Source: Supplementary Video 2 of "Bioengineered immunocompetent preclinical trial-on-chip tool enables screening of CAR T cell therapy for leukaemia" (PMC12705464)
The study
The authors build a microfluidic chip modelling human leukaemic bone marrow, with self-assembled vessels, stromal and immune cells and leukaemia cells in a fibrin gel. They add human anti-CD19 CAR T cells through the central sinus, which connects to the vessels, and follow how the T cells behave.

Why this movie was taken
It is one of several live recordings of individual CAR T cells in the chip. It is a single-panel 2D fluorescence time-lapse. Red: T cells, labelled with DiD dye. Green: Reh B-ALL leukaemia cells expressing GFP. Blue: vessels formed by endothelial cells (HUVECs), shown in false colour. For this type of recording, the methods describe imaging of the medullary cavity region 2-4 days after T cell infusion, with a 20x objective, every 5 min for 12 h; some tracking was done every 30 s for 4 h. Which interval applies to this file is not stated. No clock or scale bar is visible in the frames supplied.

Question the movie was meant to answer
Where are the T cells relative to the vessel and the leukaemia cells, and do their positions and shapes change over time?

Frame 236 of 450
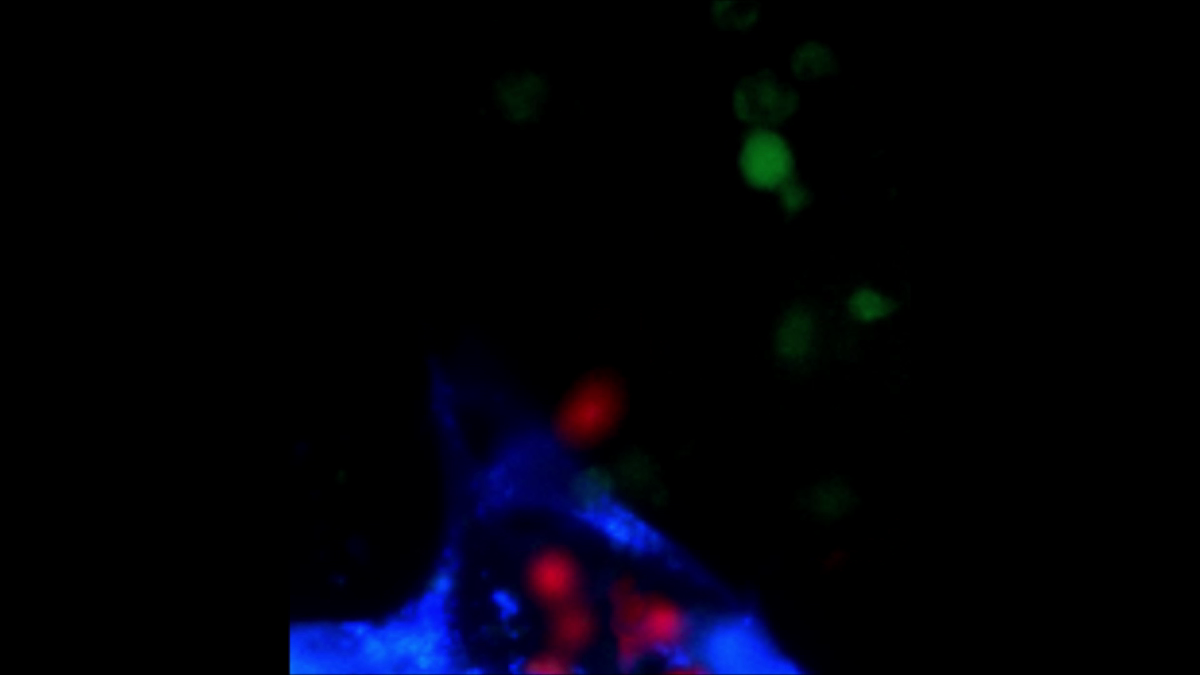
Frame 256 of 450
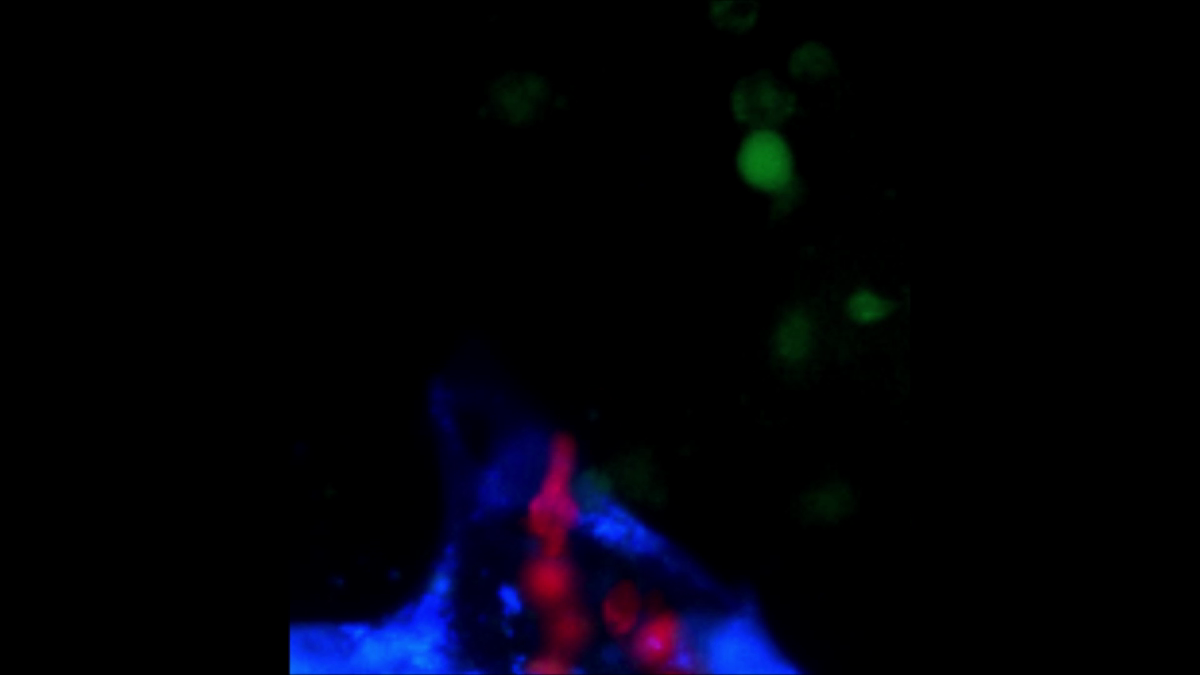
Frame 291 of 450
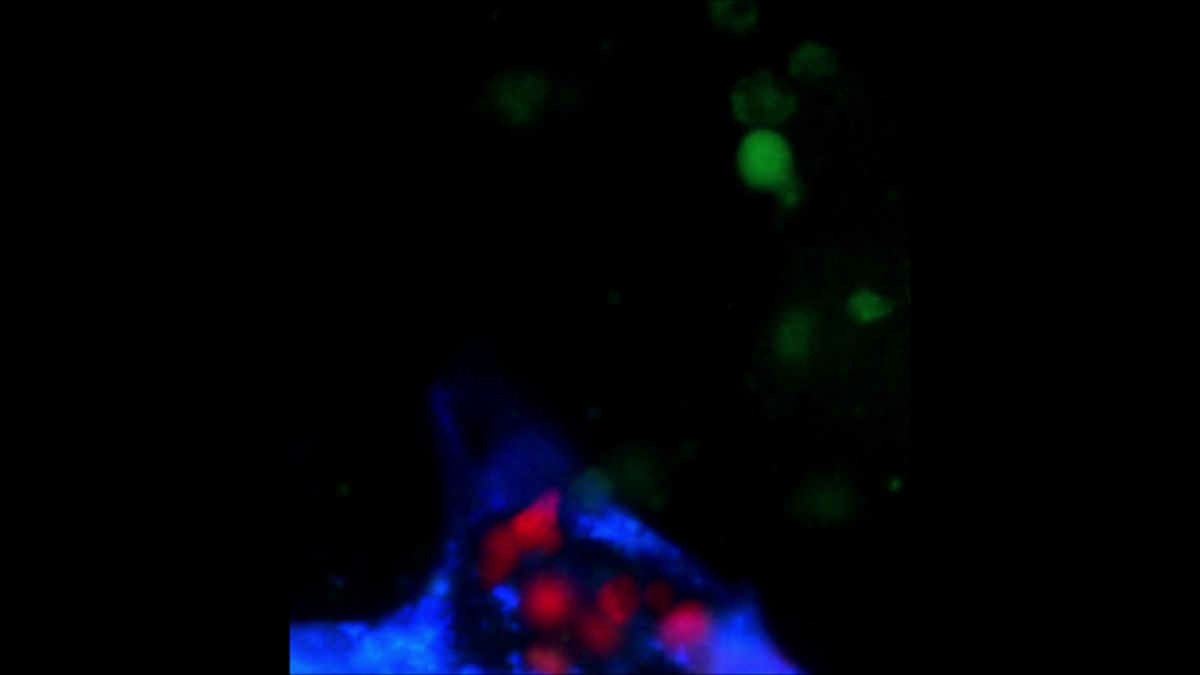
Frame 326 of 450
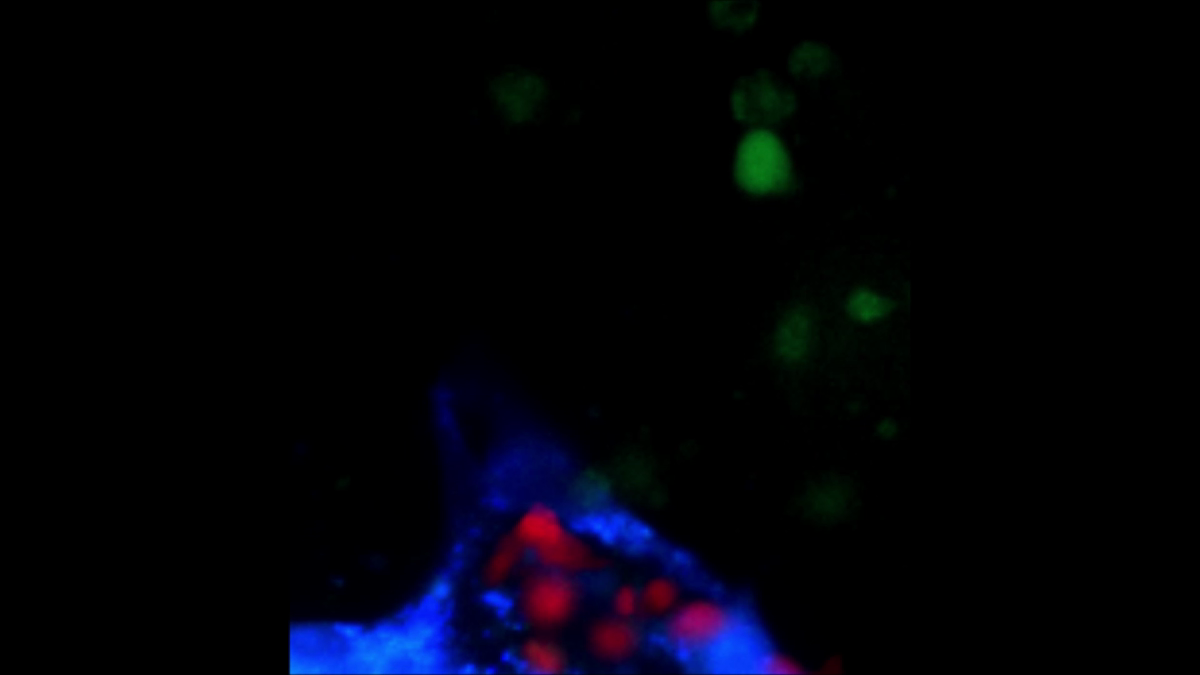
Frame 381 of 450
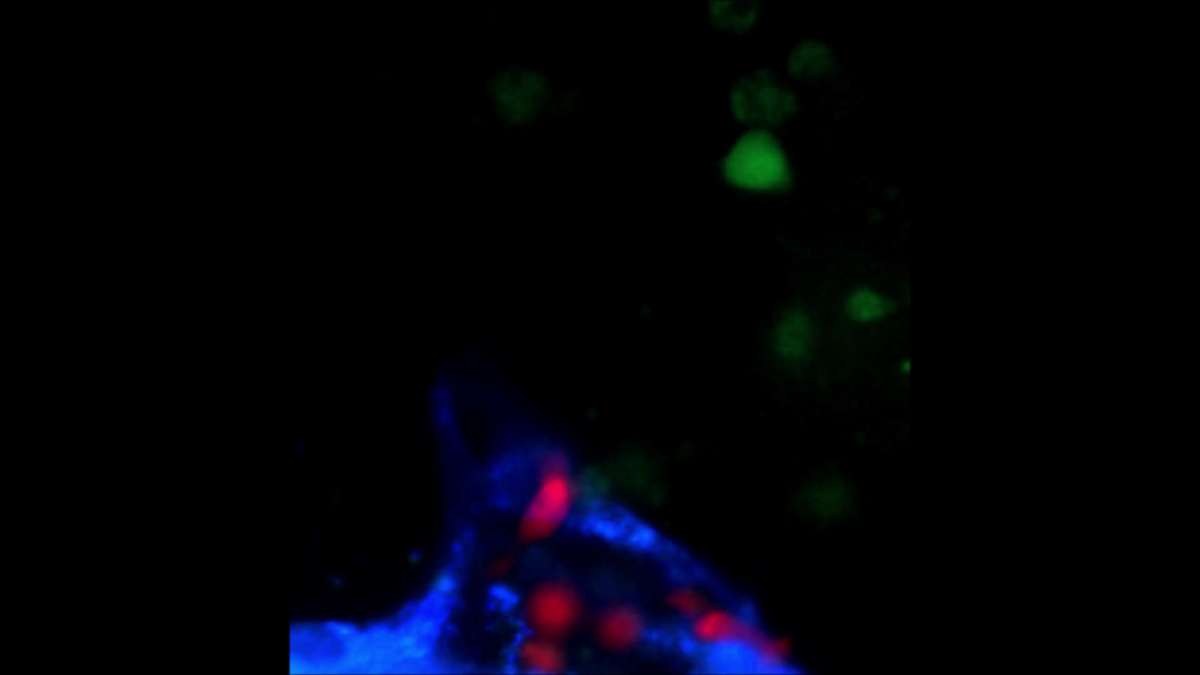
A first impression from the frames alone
A CAR T cell moves from gel into the vessel outline, the reverse of the expected exit, and displaces a resident T cell. Seen: the gel T cell runs to the dim endothelium, stretches into a cord, sends a broad front into the dark inner region and draws its tail in after it. A round T cell deep to it shifts by about half its width as the front arrives, far more than its earlier jitter. Known: reverse transmigration is described for leukocytes, but CAR T infusion models mainly look for outward passage. Inference: the push suggests both cells share a depth, so real entry is plausible. A returning T cell would be counted as non-infiltrating in an endpoint image. Crawling over, under or beneath the endothelium would look the same in this view.

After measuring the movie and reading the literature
Two CAR T cells cross vessel outlines inward
In two flat films of a bone-marrow chip, one engineered T cell each passes inward across a vessel outline, one of them being the authors' own example of exit, but no depth data show that either entered the blood space.

Luminal entry cannot be shown from this film: there is no depth, junction label or luminal tracer, and the one depth cue, edge sharpness, goes against the two cells sharing a plane. What can be checked is movement in projection.

That movement is real. The film has 90 distinct images, negligible drift and no splice. One T cell blurs, refocuses, runs to the dim endothelium and elongates between two bright endothelial patches. Its area over the endothelial band falls from 2818 px to 0 in 15 images while the inner area rises. The blue layer dips slightly and shows no hole.

The first reader missed what follows. The cell backs into the gap at tp72-79, goes deep again, and is straddling when the film ends. This is shuttling at one site.

The push is seen in one resident: 25 px, half its width, within three images of overlap, against about 11 px before. A neighbour moves too, another T cell has just arrived, and the right endothelial patch was already drawing back. Contact is suggested; mechanical pushing is untested.

Could the film run backwards? Rising green signal raised the suspicion. Fading DiD, though not smooth, the trailing tail and the authors' arrow 'Outside → Inside' make it unlikely.

That arrow limits novelty. ED Fig. 3b plots this cell to the cord stage, while the text says infiltration into the perivascular area. Its t=12 and t=14 panels look out of order.

The most useful addition is Video 1, the exit example. The one exiting cell followed leaves (outside fraction 0.44 to 1.0, tp14-17), crawls in gel, rejoins the wall and passes back (0.85, 0.40, 0.15, 0 at tp24, 28, 34, 39) before moving off on the inner side. Published panels stop before this. Values at tp19-21 are spoiled by debris in the wall line, and the cell lies along the wall for about 12 images, so crawling over it is not excluded.

So 2 cells in 2 of 5 movies cross a vessel outline inward; Videos 4 and 5 were not resolvable, Video 3 not applicable. My reading, about even odds, is that at least one passed through the wall. Prolonged subendothelial crawling has been said possibly to favour reverse transmigration, so this is a new case of a known kind. Two cells give no frequency and nothing about CAR T cells in general. Stacks with a luminal dye and junction marker, scoring both directions, would decide it.

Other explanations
1. Crawling over, under or beneath the endothelium (about 45% for Video 2). For: blurrier resident, focus change at tp34-48, back-and-forth at the gap. Against: cord shape, shift timed to overlap. Not testable without depth.
2. Cell anchored in the gap, crossing begun but not finished (about 20% for Video 2). For: band area returns at tp72-79 and tp88-90.
3. Film played backwards, really an exit (about 5%). For: green objects rise by about 16-23 and green background from 0.04 to about 1. Against: resident DiD peak 175-200 early, 149-150 late, though not monotonic; the gel cell trails a thin tail; the authors label the same direction.
4. Round cell moved by crowding or vessel change, not contact (about 35%, about the push only). For: another T cell arrives at tp46, a neighbour shifts too, and the right endothelial patch was already drawing back slowly before the crossing. Against: the step is abrupt and begins within one image of overlap.
5. Drift, repeats, splicing: excluded.

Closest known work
Nearest: PMC12705464 (opened, the source): the same Video 2 cell, labelled outside to inside. Left as new: the shuttling, the resident's shift, and the return of the Video 1 cell.
PMC10153390 (opened, preprint): same wording.
PMC5810271 (opened, passages): nearest outside the source. T cells crawl under an endothelial monolayer, and prolonged subendothelial crawling is said possibly to raise the chance of reverse transmigration; monolayer on glass, observed direction is exit, no CAR T cells.
PMC9715433 (opened, passages): T cells cross lymph-node venules at hot spots and crawl in a perivascular channel; direction is toward tissue.
Not opened, abstracts only: PMC7753044 and PMC8284598 (neutrophils returning or reverse transmigrating), PMC12523990 (monocyte reverse transmigration), PMC8331046 (breast cancer cells entering and leaving HUVEC networks).
Six title-and-abstract searches returned no CAR T cell re-entry; this is not proof of absence.

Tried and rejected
Reverse playback: judged unlikely; the rising green signal speaks for it but is largely additive. Drift and duplicates: not the cause. Lasting endothelial hole: none, only a slight dip. Shared depth from the push: not upheld; later sharper readings at the resident (0.071 at tp61, 0.076 and 0.095 at tp81 and tp86) may include the intruder lying next to it. Automatic wall line in Video 1: failed at debris and far left, values there not used.

